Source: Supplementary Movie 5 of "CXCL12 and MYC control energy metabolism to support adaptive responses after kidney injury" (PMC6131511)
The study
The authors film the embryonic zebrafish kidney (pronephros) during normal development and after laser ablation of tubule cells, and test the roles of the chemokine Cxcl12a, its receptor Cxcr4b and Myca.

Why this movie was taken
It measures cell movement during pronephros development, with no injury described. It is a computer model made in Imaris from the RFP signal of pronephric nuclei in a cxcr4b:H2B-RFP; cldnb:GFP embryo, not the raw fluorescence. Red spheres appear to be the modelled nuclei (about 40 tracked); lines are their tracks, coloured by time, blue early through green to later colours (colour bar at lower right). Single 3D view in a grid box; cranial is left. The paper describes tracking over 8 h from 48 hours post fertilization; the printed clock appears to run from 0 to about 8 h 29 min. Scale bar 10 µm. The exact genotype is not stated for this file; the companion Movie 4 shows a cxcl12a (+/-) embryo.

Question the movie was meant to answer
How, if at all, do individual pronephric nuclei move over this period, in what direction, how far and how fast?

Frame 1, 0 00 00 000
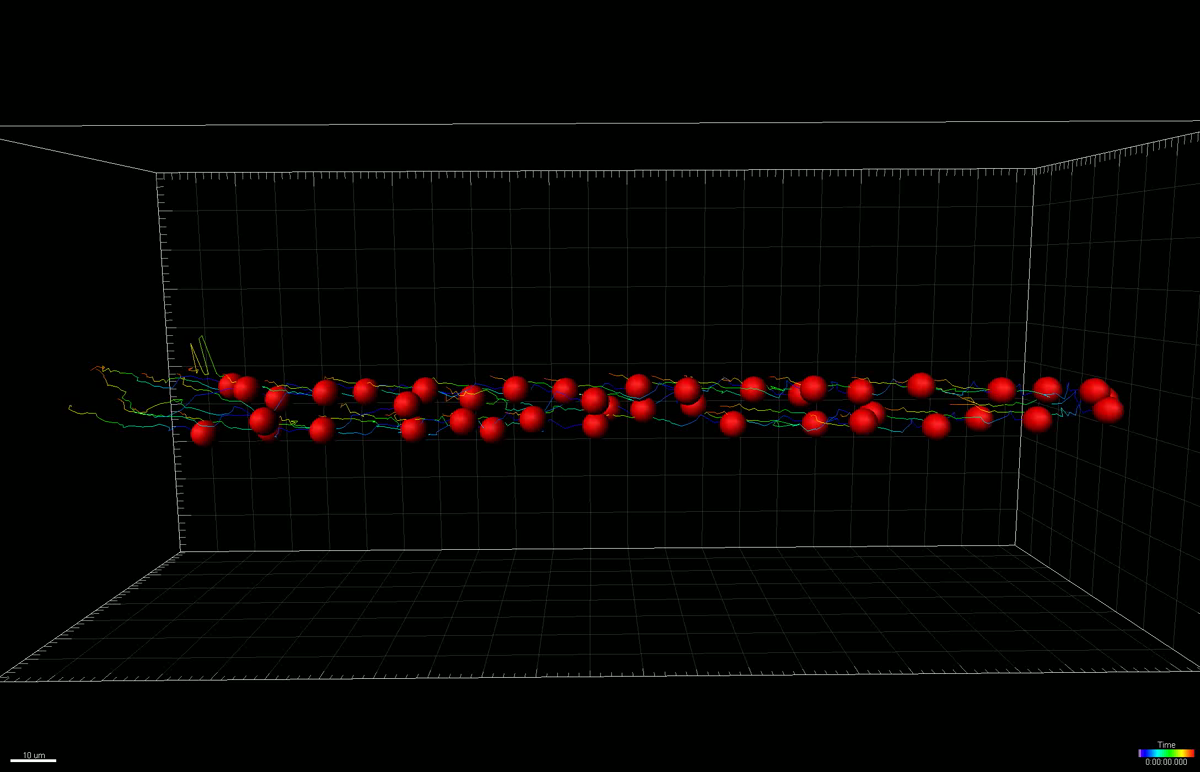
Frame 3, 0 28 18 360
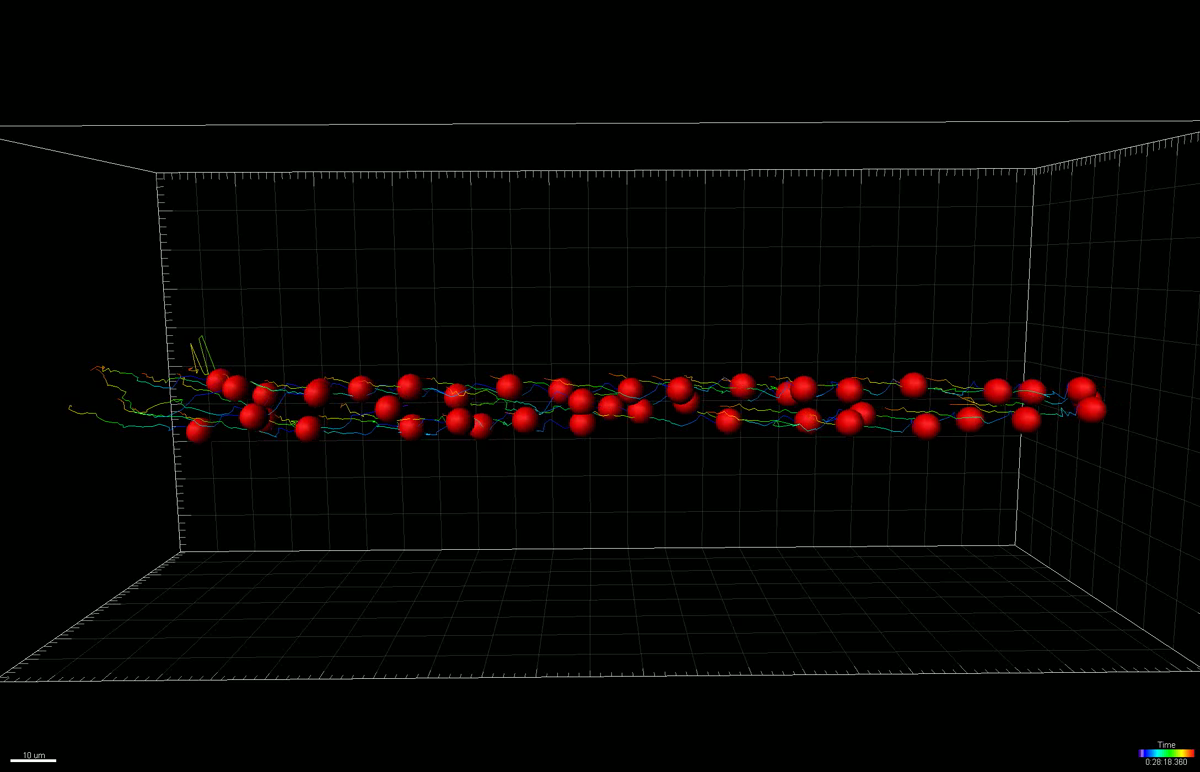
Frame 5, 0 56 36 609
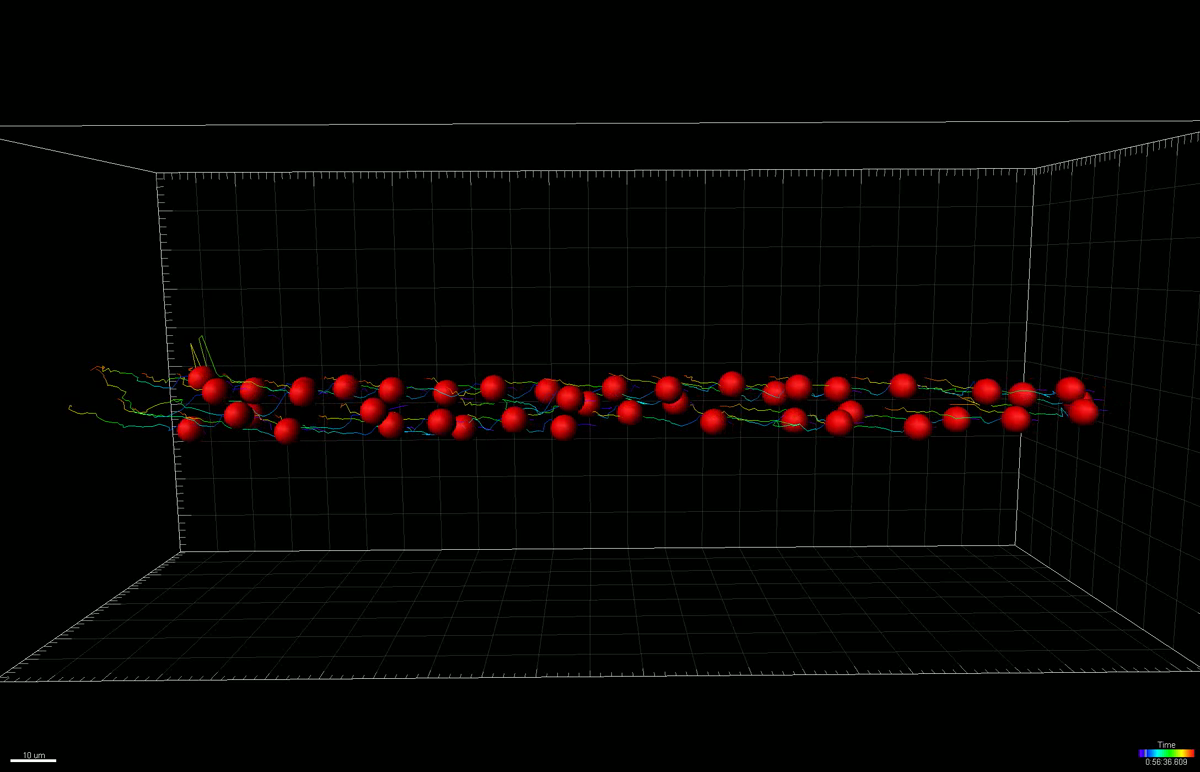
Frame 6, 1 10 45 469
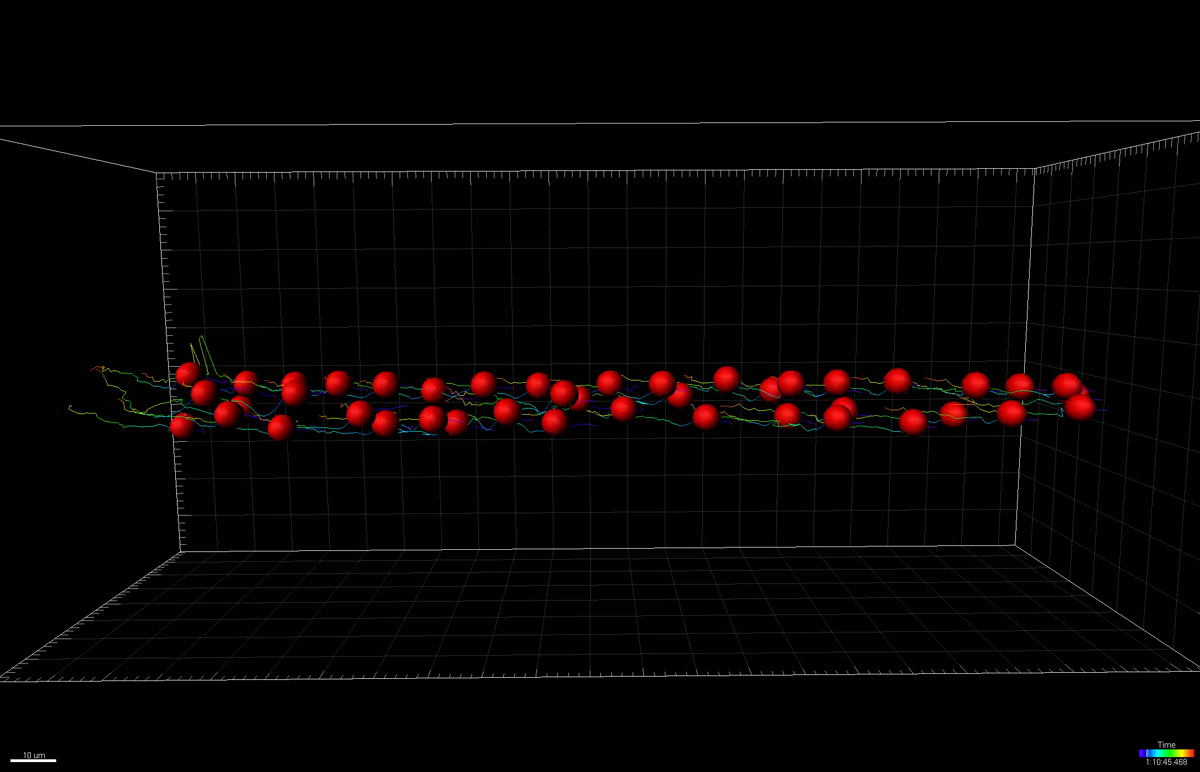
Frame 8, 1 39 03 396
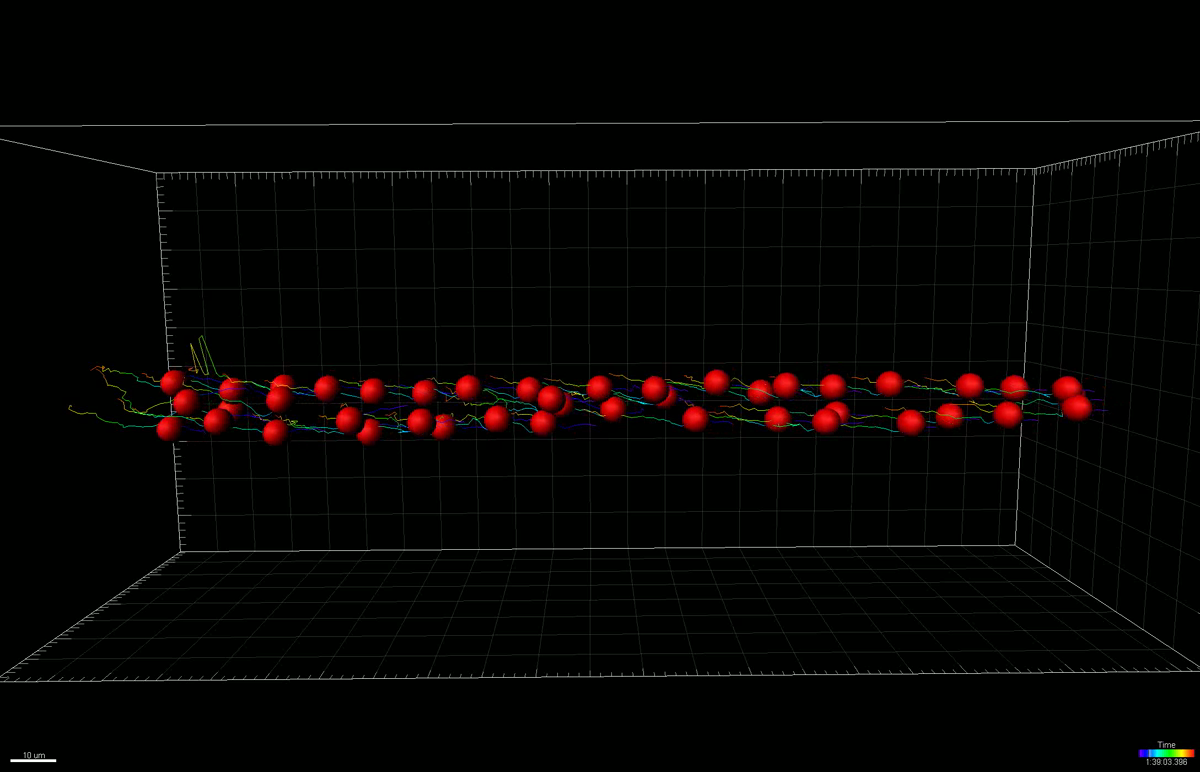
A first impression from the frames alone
One tubule nucleus is a persistent laggard, and the nucleus behind it closes to about 7 µm and then moves at the same pace, as if queuing. Following nuclei through the close-ups, most in this region cover about 34–36 µm between frames 1 and 36. One covers only about 29 µm. It already lags in the first two hours and nearly stalls in the last hour, advancing about 1.5 µm while nuclei ahead of and behind the pair gain about 4 µm or more. Its follower closes from about 10 µm to about 7 µm by frame 28. It then holds that distance, and both slow together. The notes describe uneven, stop-and-go steps, but not a cell that is slow for the whole movie or a follower that matches it. Drift cannot explain this, because immediate neighbours on the same wall move normally. Inference: a cell with stronger basal adhesion, weaker crawling or a different identity may act as a moving obstacle, and about one cell length may be the packing limit. From other work, multiciliated cells are scattered among transporting cells in parts of the pronephros, so fate could set speed. This movie does not identify cell type.

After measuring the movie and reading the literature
The slowest kidney nucleus is probably just ordinary spread
In a fish kidney tubule where all cells drift headward, one of 30 tracked nuclei travels least and the nucleus behind it draws closer, but the lag is no bigger than expected for the slowest of 30, falls mostly in the second half, and the two nuclei do not step together.

Not tested, for lack of data: true 3D positions, cell type, membrane contact, and any second uninjured embryo. Everything below concerns one pair among 30 fully tracked nuclei.

Two days after fertilization the cells of the zebrafish pronephros creep headward together. The first reader saw one nucleus lag and its follower close in and then keep its pace, and proposed a moving obstacle with a queue.

The lag and the approach are real in the picture. The leader travels 28.4 µm, lowest of 30 (mean 32.7, SD 2.0); the follower travels 30.9 µm, and their spacing falls from about 9.7 to 7 µm. Supplementary Movie 4, the raw recording of the same embryo, shows the same two nuclei, although both fade late.

The behaviour read into them does not hold up. A minimum this low arises in about a third of random samples of 30, and in 8-26% when only the 11 nearest caudal tracks are used. The lag is uneven: relative to shared motion the leader is 11th slowest in the first half and 2nd slowest in the second. The follower does not close and hold; the gap reopens to 8.7 µm at frame 17 and 8.0 µm at frame 30. Their steps are uncorrelated (0.03). Injected moderate coupling would give so low a value in 2% of cases, weak coupling in 10%. Two other neighbour pairs come closer than 7 µm in projection.

Across 30 nuclei, early relative speed does not predict late relative speed (r=-0.22, p=0.24), which is the reader's own refuting result. Injected lasting differences of SD 2 µm produce so low a value in under 1% of runs, but smaller differences could hide, and a steadily slow single cell is not excluded: 6 of 29 injected laggards looked as uneven as this one.

The best reading (inference, about 75%) is ordinary scatter, with the extreme cell picked by eye and the cell behind it drawn closer as a consequence. A truly slow cell without a queue remains possible (about 15%). The laggard is dim in the reporter, and in 13 caudal tracks dim nuclei travel less (rho 0.65, p=0.015), but not in 17 cranial ones; the test was chosen after seeing the data.

The paper gives average speeds and displacements; no laggard or spacing analysis was found in the parts read. Earlier pronephros work describes segment-scale rate differences that stretch the linked epithelium.

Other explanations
1. One truly slow cell or cell type, without queuing: about 0.15. For: rank 1 of 30; dim reporter; among 13 caudal tracks dim nuclei travel less (rho 0.65, p=0.015). Against: chosen after seeing the data; 17 cranial tracks rho 0.02; all 30 rho 0.38 (p=0.04), without the leader 0.32 (p=0.09); early-frame brightness over all 30 rho 0.29 (p=0.12); some very dim nuclei travel normally. No cell-type marker, so multiciliated fate is untested.

2. A slow cell with a queuing follower (the first reader): about 0.05. For: 1 pair closes by about 2.7 µm. Against: the gap reopens twice, no step coupling. Weak coupling (0.3) is not excluded. Membrane contact was not measured.

3. Perspective or tracking error: about 0.03. Against: leader sphere 5.86 µm in apparent diameter, larger than most, so if anything closer to the viewer, which would enlarge its travel; the raw movie shows the nucleus. Against this dismissal: both nuclei fade in late frames, when the last-hour slowing is measured, so spot-placement error there is possible.

4. Whole-tissue drift or stretch: real (raw early-late r=-0.71; cranial nuclei faster early, caudal later) but removed before testing and not specific to this cell. Not counted separately.

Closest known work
Nearest: PMC3399848 (opened, passages). Same: pronephric cells migrate together, linked by junctions, and unequal rates along the nephron change internuclear distance. Differs: segment-scale, 4-10 cells averaged; no neighbour-pair analysis in the passages read. Left as new here: only the negative result that neighbours' relative steps are uncorrelated, in one embryo.

PMC6131511 (source, opened by passages): same movie, averages only.

PMC4092191 (opened, passages): collective migration in repair; individual cells traced for closure distance.

PMC7237209 (opened, passages): zebrafish T cells whose speed differences persist for hours; such persistence is not detected here.

PMC6478698, PMC1781496 (abstracts in search only): multiciliated and transporting pronephric fates; no link to speed in the text seen.

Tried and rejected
Lasting speed rank: not detected, with limited power for small differences. Follower matching leader: step correlation 0.03; moderate coupling unlikely, weak coupling open. 7 µm packing limit: not supported in projection. Identity swap or perspective: not supported. Reporter brightness: caudal only, post hoc. Raw early-late r=-0.71 reflects position along the tubule and falls to about -0.2 after detrending. In the caudal tracks a quadratic fit gives r=-0.54 (p=0.06), again not positive. Could not be run: 3D track export, cell-type reporter, membrane contact, a second uninjured embryo.

